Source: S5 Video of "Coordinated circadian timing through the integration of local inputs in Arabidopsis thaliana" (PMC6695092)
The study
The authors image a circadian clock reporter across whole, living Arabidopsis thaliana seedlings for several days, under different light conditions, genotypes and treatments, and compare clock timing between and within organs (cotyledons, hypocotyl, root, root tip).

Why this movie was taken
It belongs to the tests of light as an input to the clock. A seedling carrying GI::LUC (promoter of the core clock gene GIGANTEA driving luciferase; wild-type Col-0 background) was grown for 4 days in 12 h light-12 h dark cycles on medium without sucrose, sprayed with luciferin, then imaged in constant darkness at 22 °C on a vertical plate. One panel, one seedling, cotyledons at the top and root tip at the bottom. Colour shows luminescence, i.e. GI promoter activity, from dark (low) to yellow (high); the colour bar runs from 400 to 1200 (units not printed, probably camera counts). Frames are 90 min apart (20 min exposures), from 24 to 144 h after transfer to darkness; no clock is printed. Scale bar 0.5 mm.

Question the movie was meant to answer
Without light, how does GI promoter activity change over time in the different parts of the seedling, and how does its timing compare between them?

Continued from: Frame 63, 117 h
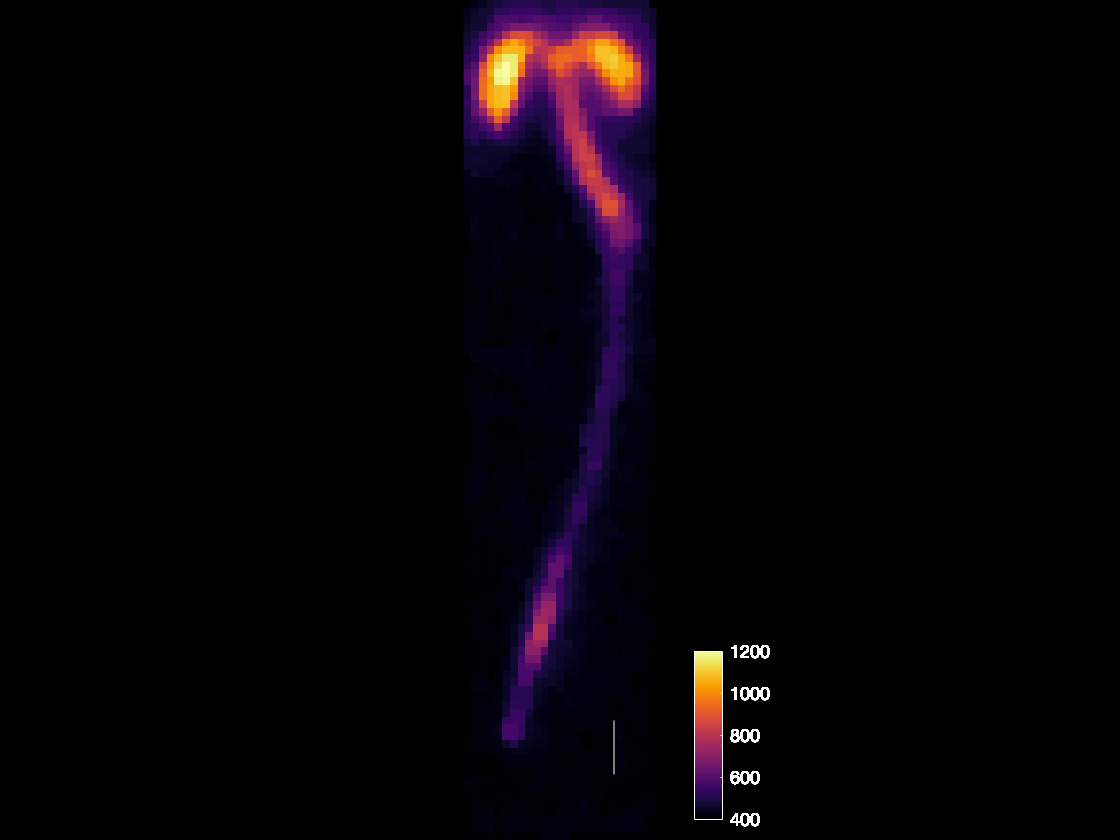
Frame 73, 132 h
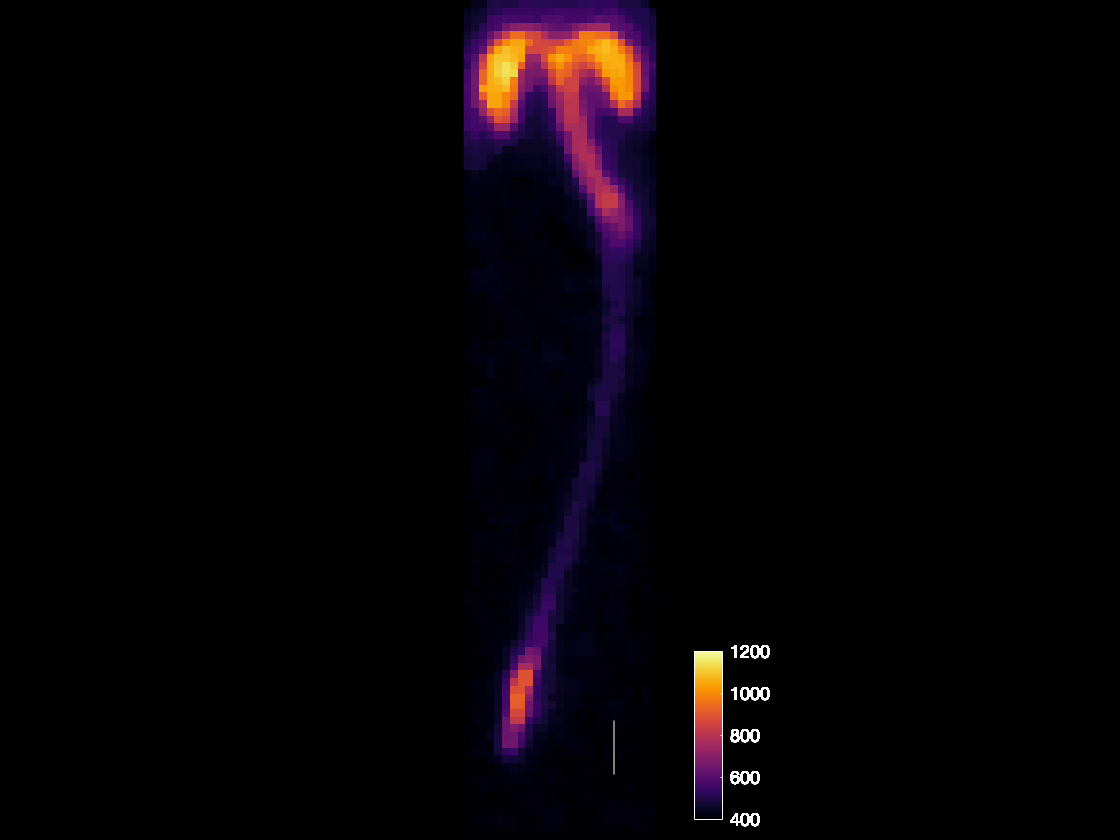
The root tip cells complete a fifth round of GI activation after more than five days without light, so their clock still has energy and luciferin enough to drive strong expression. The faint upturn at 117 h was real: the most distal cells brighten steeply, reach the top of the scale at about 122-124 h, and start dimming first by 128 h. By 132 h the strongest remaining activity lies slightly shootward, while the preceding wave has faded farther back. Off-scale time is about 6-8 h, similar to cycle four, so the loss of amplitude has probably slowed. The rise comes about 23 h after the last, so the tip's short period holds.

The hypocotyl and its probable junction with the root peak near 122-124 h, some 30 h after their previous peak, then fade; the upper and middle root show a faint peak at the same time. The cotyledons still oscillate, but weakly. One blade recovers from its trough near 115 h to a shallow fourth peak at about 128 h; the other does not bottom until about 120-123 h and is still creeping up at 132 h. The two blades have thus drifted several hours apart. Their small amplitude may mean cells within each blade losing synchrony, although weaker oscillation within each cell would look similar.

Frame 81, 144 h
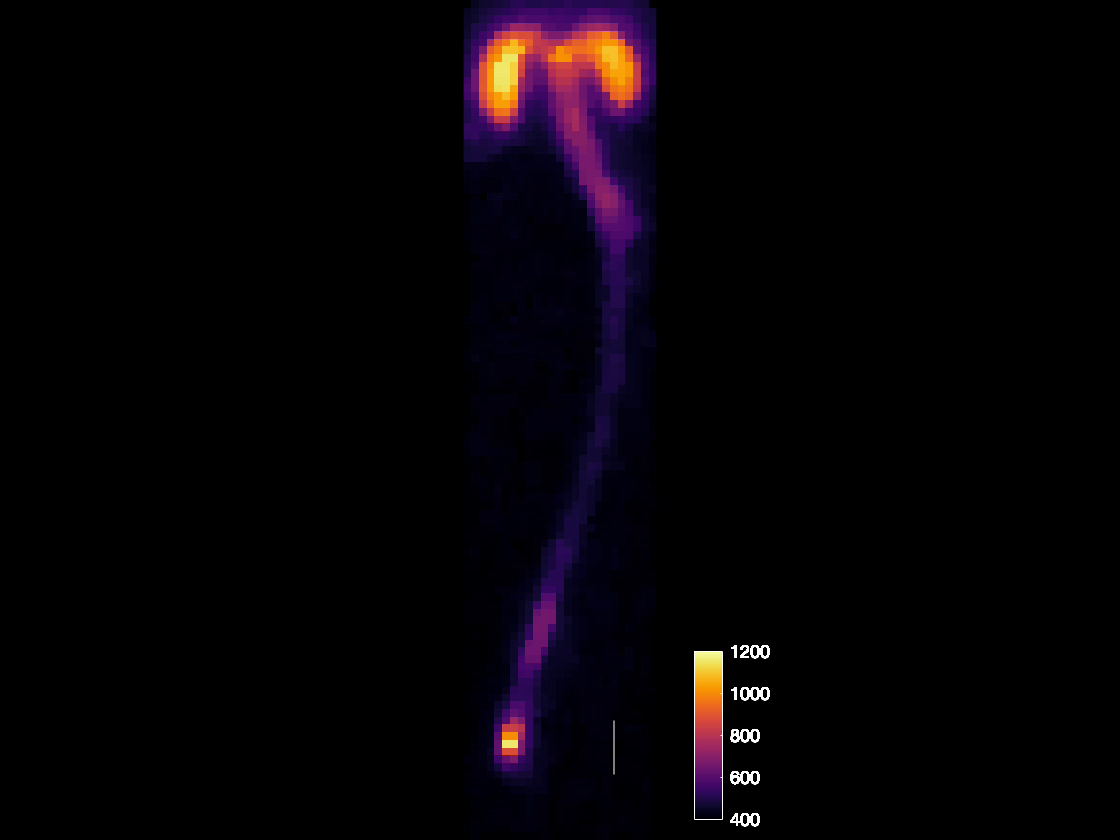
The root tip cells fire a sixth round of GI activation after six days without light, while the fifth wave is still travelling away from them. The most distal cells reach a trough near 136-138 h, turn up by 140 h and climb steeply to near the top of the scale by 144 h. This comes about 22 h after the last such rise; rises since 54 h average about 22-23 h. The older active zone moves roughly 0.7 mm shootward and weakens, leaving a dim gap behind a nearly stationary tip, as expected of offset or locally coupled oscillators.

The hypocotyl and its probable junction with the root fade and level off, without a clear new rise, and the upper and middle root reach another low near 138 h. The cotyledons stay high: one blade drifts down from its shallow fourth peak, while the other passes a similar weak peak near 134 h. Poor synchrony between their cells, or damped rhythms within them, remains likely. Without light, GI rhythms thus persist, but organ phases drift apart: the tip runs fast, the rest of the root and the hypocotyl slower, and the cotyledons slowest.

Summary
Arabidopsis cells carry clocks in which morning repressors (CCA1, LHY) and the evening complex limit GI transcription to part of each cycle. In constant darkness without sugar, this seedling kept switching GI on and off in every organ.

The root tip began its first rise by 26 h and fell before the cotyledons, by 40 h. Later rises reached or neared the top of the scale near 54, 76, 99, 122-124 and 144 h, about 22-23 h apart. After most peaks, activity moved into younger root behind the tip as distal cells dimmed. The hypocotyl and its probable junction with the root peaked near 35, 63, 92 and 123 h. The upper and middle root, though weak, kept almost the same time, with shrinking peaks near 34-38, 63, 92 and 122 h. The cotyledons were slowest, with troughs near 53 and 86 h, a third peak around 100 h and a faint fourth cycle on high expression.

Independent, perhaps locally coupled oscillators with unequal periods would explain this; repressors and coupling were not imaged.

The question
Without light, GI activity stays rhythmic throughout, but at different speeds: roughly 22-23 h in the tip, 29-30 h in the hypocotyl and the rest of the root, and 31-34 h in the cotyledons. The tip leads from the start and gains almost a full cycle by 99 h, when tip and cotyledons only appear aligned. The 48 h (tip near trough, cotyledons falling), 68 h (tip low, cotyledons off scale), 99 h and 144 h frames show this best.

For this seedling, the divergence of tip, axis and cotyledons is clear. The answer is partial overall: tip and cotyledon peaks are clipped, late root and cotyledon rhythms are faint, and this is one seedling. The study's constant-light seedling differs: its cotyledons cycle in about 27 h and lead the hypocotyl and root, so the cotyledons' lag here is probably an effect of darkness, but one seedling per condition cannot prove it. In older, mature plants in darkness, roots and shoots damped quickly and had similar periods of 30-36 h [PMC5006879], which fits the main root and shoot here but not the fast tip.

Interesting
1. Cotyledon expression stays high while its rhythm flattens after about 106 h, unlike the tip's. A faint fourth cycle remains, and it comes about 6 h later in one blade than in the other. Cells may be desynchronising, or each oscillator may be damping. The flattening is fairly sure, the offset between blades moderately so, the cause unknown. Single-cell clock imaging, or a light pulse to resynchronise cells, could separate these.

2. The hypocotyl peaks before the cotyledons from the second cycle, in step with most of the root, so the shoot is not one timing unit. Differences in reserves or weak coupling could explain this. I am fairly sure of the order, because unclipped cotyledon margins show it too. Imaging several seedlings, cut organs and local sugar supply would test the cause.

3. The root tip advances about 1 mm from 24 to 144 h, more than my "hardly moves" implied over short intervals. Growth therefore adds to the gap between the tip and older active zones, although their shootward movement still needs phase differences. Tissue that lay at the tip in the first cycle later peaks near 59, 86 and 116 h, at intervals lengthening from about 26 to 30 h, so cells left behind by the tip probably slow to the older root's pace. In constant light, single root tip cells also run faster than upper root cells, and a model of coupled oscillators reproduces such waves [PMC5988422]. Tracking marked cells while blocking growth or plasmodesmata would test it.

